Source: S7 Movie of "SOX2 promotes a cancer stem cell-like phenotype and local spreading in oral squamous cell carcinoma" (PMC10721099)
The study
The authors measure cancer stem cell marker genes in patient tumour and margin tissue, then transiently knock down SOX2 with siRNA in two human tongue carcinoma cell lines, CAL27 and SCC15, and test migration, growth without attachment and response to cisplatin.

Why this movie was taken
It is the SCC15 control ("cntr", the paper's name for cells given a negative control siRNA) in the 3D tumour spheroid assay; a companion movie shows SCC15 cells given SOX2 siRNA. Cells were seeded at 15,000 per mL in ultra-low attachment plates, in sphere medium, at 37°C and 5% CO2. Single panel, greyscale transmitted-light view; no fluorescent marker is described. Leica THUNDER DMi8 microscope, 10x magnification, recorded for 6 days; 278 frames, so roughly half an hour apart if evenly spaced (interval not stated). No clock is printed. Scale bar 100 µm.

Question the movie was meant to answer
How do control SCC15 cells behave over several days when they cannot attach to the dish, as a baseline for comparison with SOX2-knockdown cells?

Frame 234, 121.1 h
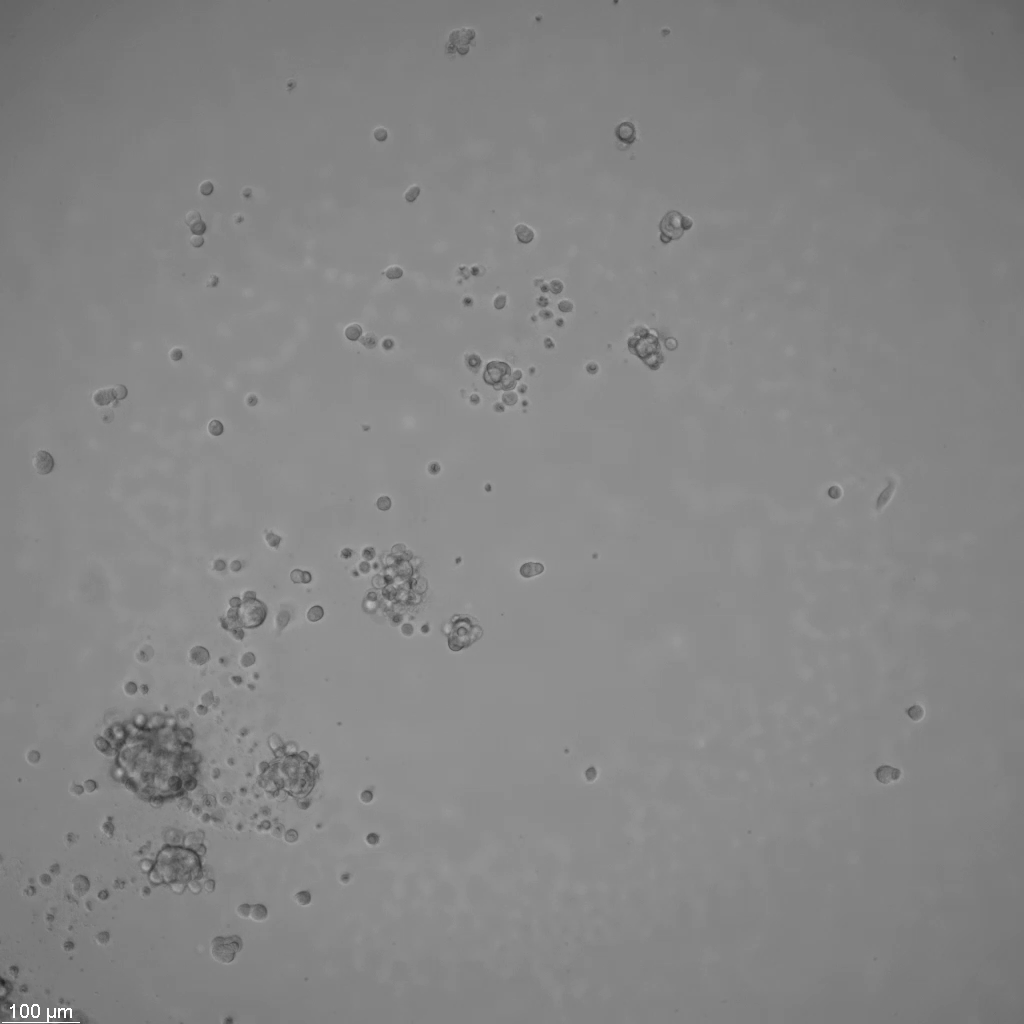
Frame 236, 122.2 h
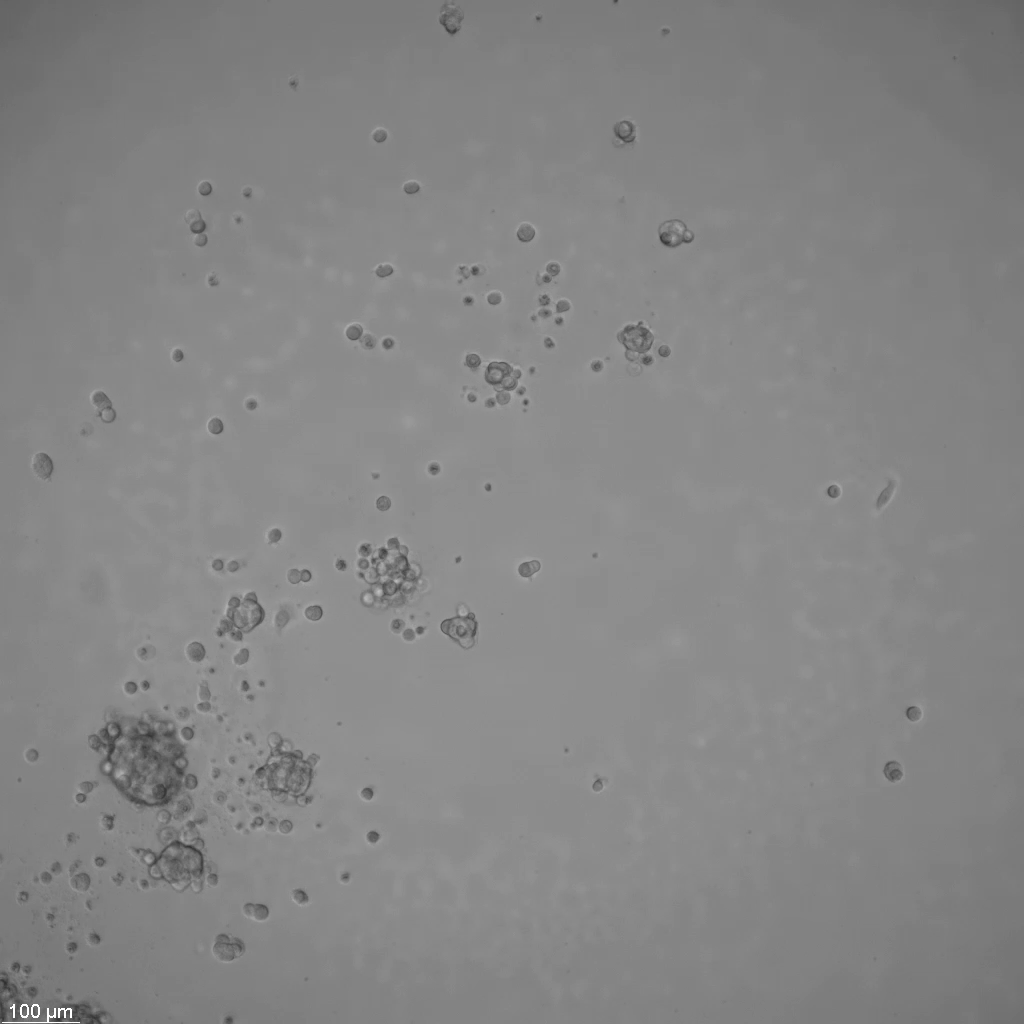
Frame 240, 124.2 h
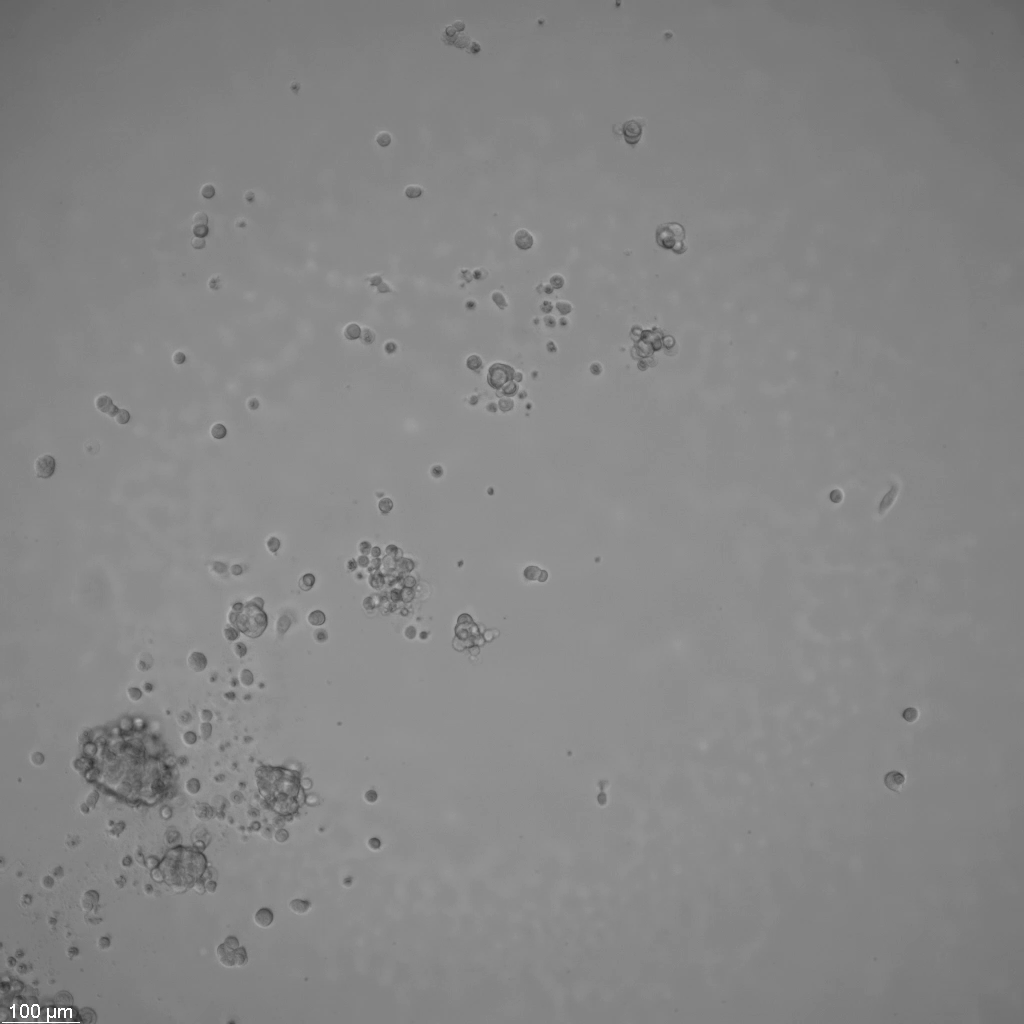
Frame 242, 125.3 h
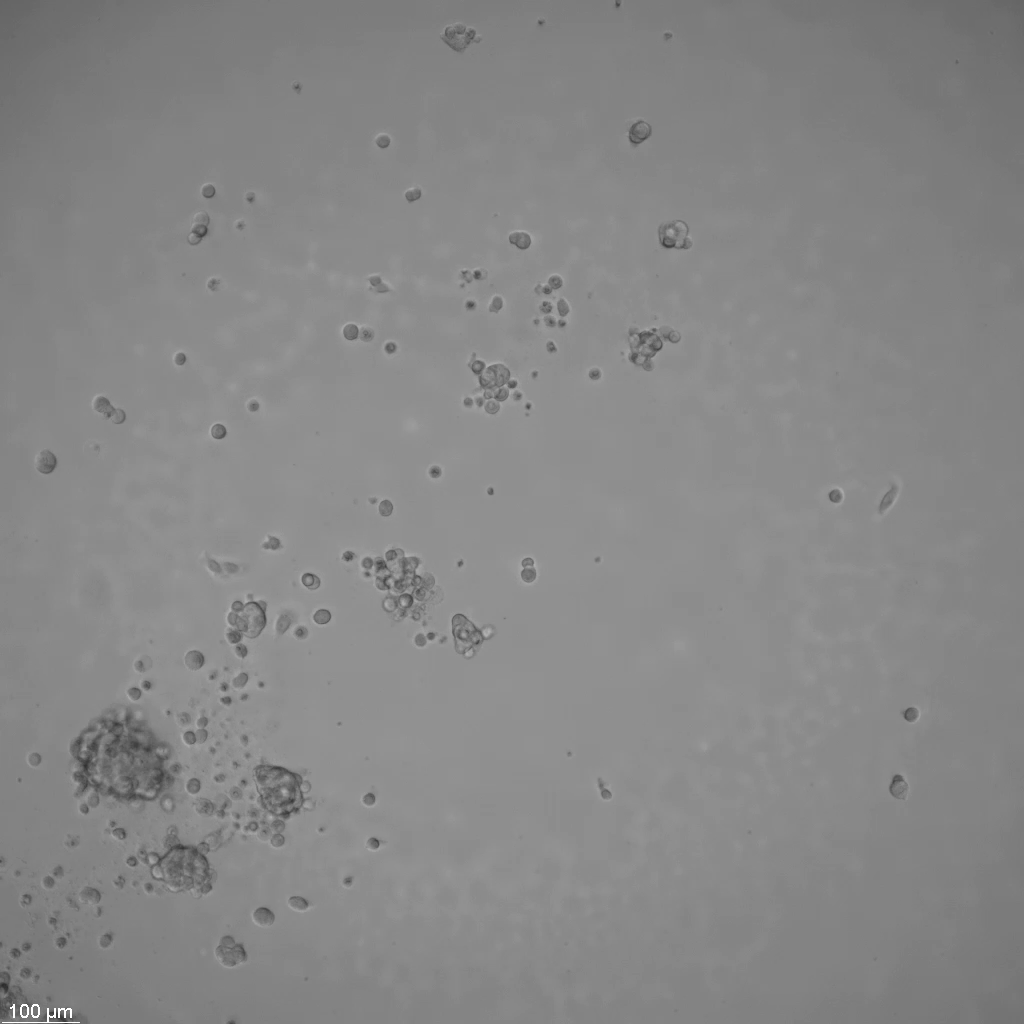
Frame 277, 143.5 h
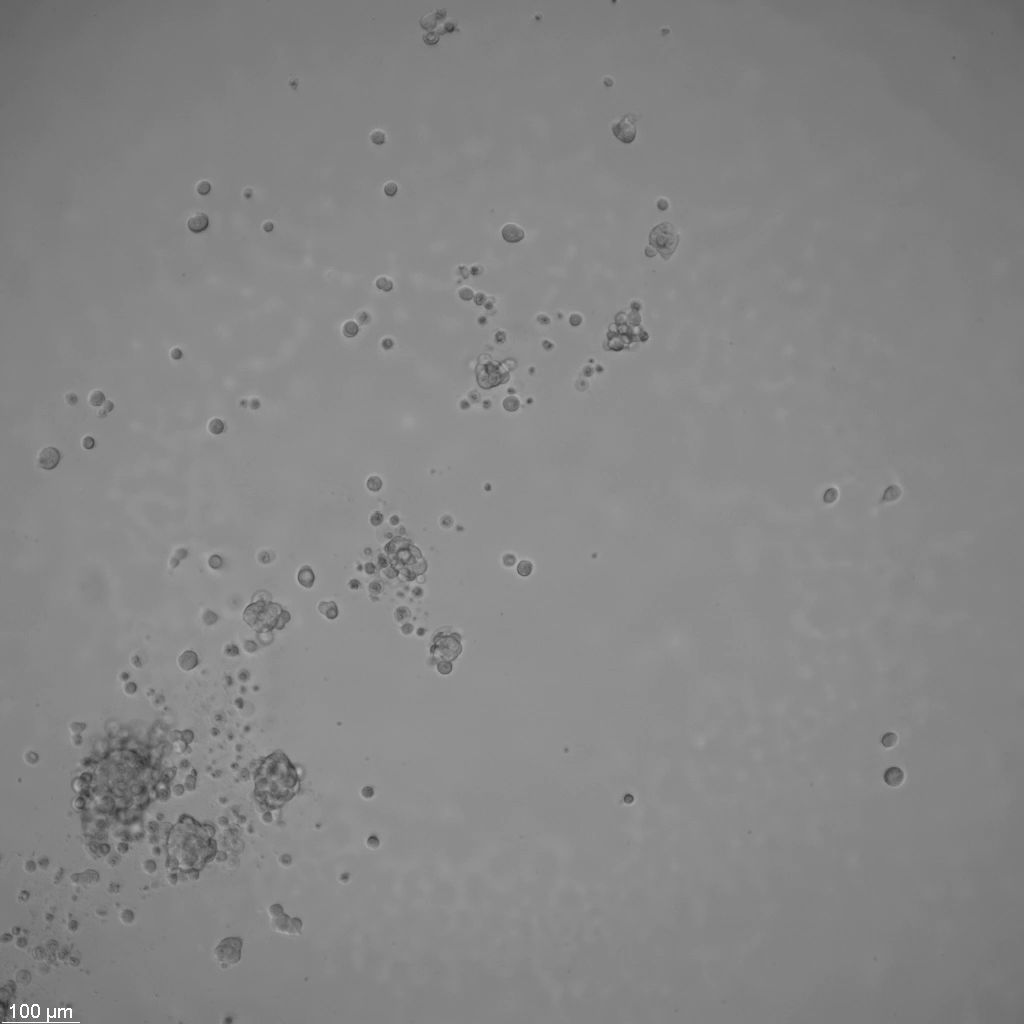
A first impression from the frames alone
Doublet turns into a persistent ring-in-ring body: a possible cell-in-cell (entosis) event. Two touching round cells at 121.1-122.2 h overlap at 123.2 h and look like one body at 124.2 h. From 125.3 h they mostly appear as one round body with a concentric inner outline, still present at 144.0 h in nearly the same place. Earlier notes put the loss of the doublet down to turning or compaction. A freely turning pair should look two-lobed again often, and it hardly does (131.5 h is ambiguous). Matrix-detached epithelial and carcinoma cells are known to undergo entosis, where one cell is taken into its neighbour. That would be a hidden route of cell loss in a spheroid assay. Entosis here is inference: a vertically stacked pair or a cell with a large vacuole would look similar.

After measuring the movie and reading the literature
Overlapping, turning cells mimic a cell-in-cell event
A floating pair of mouth-cancer cells looks like one cell inside another, but frame by frame the cells slide over each other, separate again and only later pack into a tight clump, which does not show that one swallowed the other.

What cannot be tested comes first. The movie has one greyscale plane and no nuclear or membrane marker, so engulfment in the last ten hours can be neither proven nor excluded. What follows concerns one event, plus a shape count in the same movie.

The flagged object is a small floating cluster of SCC15 cells. The reader saw two cells at 122 h become a lasting ring-in-ring body and proposed entosis, one live cell entering another. Part of this is real. A dumbbell at frame 236 is compact by 242, and from about 134 h to the end there is a compact body with a dark rim and a brightening centre.

The timing and geometry were misread. At full frame rate, 238-248 show two whole outlines crossing, with the second cell a crescent on changing sides. The cells lie side by side at 244. Three parts are visible at 249-253, and at 254-257 a round dark cell carries a pale lobe. That speaks against engulfment completed at 122-125 h. The same cluster gave a near-concentric figure at 207-211 and came apart by 214-216.

The last ten hours are harder. The body does not reopen, its ring is the strongest in this movie, and pale caps lie at one pole and then both; these favour wrapping. Its area, 279-314 px, is too large for a stack of the two parts (137 and 165 px) and exceeds the roughly 240 px of one merged sphere, though a third cell may have joined at 250-251.

Is a ten-hour compact spell unusual? In S7, 39 of 59 tracked bodies with a two-lobed phase later became compact, and 30 of those 39 became two-lobed again; 9 did not while tracked. The count is loose: of eight viewed, six were clear multi-cell cases, and four of these stayed compact over ten hours before reopening. The best-followed one, 40 px from the target, stayed compact for about 40 h. Unity for ten hours therefore does not indicate engulfment. Reopening does not strictly exclude it either, since inner cells can escape.

Bodies with bright interiors occur in the three other spheroid movies; those followed were lone bodies with no partner seen entering.

The paper reports sphere number and diameter, not this. The nearest opened paper describes cell-in-cell structures in oral carcinoma spheroid sections, leaving nothing established as new. The best reading is overlap of turning, adhering cells in projection, seen directly, followed by tight packing, which is inferred.

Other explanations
1. Engulfment starting only at ~258 (133.6 h), the pale cell spreading round the dark one: about 11%. For: caps at both poles, bright inner disc, persistence to the end, known biology of detached epithelial cells. Against: protruding, shifting caps; area 279-314 px against ~240 px for one merged sphere (weakened if a third cell joined); no visible inner-cell shrinkage; long compact spells of other pairs that reopen. Untested: nuclei, membranes, z.

2. Entosis completed at 122-125 h, as proposed: under 2%. Came out against it: crossing outlines in 238-248, parts at 244 and 249-257. Brief entry and escape is not strictly excluded.

3. Pure vertical stack for the last 10 h: about 5%. Explains a raised bright cell, as in 242-247, but predicts about 165 px.

4. Large vacuole or dying swollen cell: about 6%. Lone bodies at S5 (1013,107) and S8 (643,189) gain bright inclusions with no partner seen entering; the S5 one balloons at 82-90. An S6 body keeps one from about 72 to 260, then collapses. Against: the target comes from several cells.

5. File or focus artefact alone: under 2%.

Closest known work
Nearest: PMC10572403 (opened), cell-in-cell structures in HSC3 oral carcinoma spheroids, with and without fibroblasts, in stained sections. Same: oral carcinoma, 3D culture. Differs: other line, fixed, no time course. What is left as new here: nothing established; at most an unproven live candidate in SCC15.

PMC5624876 (opened): time-lapse entosis in A431 and MCF7; stages about 1, 7, 3, 3 and >24 h; inner cell degraded in 9 of 13, exits in 4 of 13. Attached cells, verified by confocal and electron microscopy.

PMC9280122 (opened): review of cell-in-cell events in oral squamous carcinoma; detachment drives entosis; vacuolated 'signet-ring' cells look similar.

PMC7563411 (opened): criteria are crescent nucleus and entotic vacuole; neither can be judged here.

PMC8534218 (opened): look-alike cell-in-cell classes; the engulfed cell can live 12 h or more or escape.

PMC5505699 (abstract only): mitosis-driven entosis.

Searches on head-and-neck live imaging and on SOX2 with entosis gave no SCC15 or SOX2 case.

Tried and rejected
First detector run gave no output; a coarser one finds the target but misses the visible S6 ring, so its track counts (spanning at least 12 frames: S7 3, S8 2, S5 9, S6 0) are not compared between conditions. Splitting into lobes worked only when they were well apart (233, 236), so no separation-versus-time curve is given; it also failed on the visibly two-lobed neighbour at 100. Pure stacking was rejected on area. Segmentation errors in a check (merged debris at 240; pale cell out of focus at 272-273) were not used. The a check count rests on aspect ratio (two-lobed above 1.4, compact below 1.25) and mixes pairs with elongated single cells; it supports only that long compact spells can reopen. For (315,618), failed division followed by a later one cannot be separated from packing and reopening.

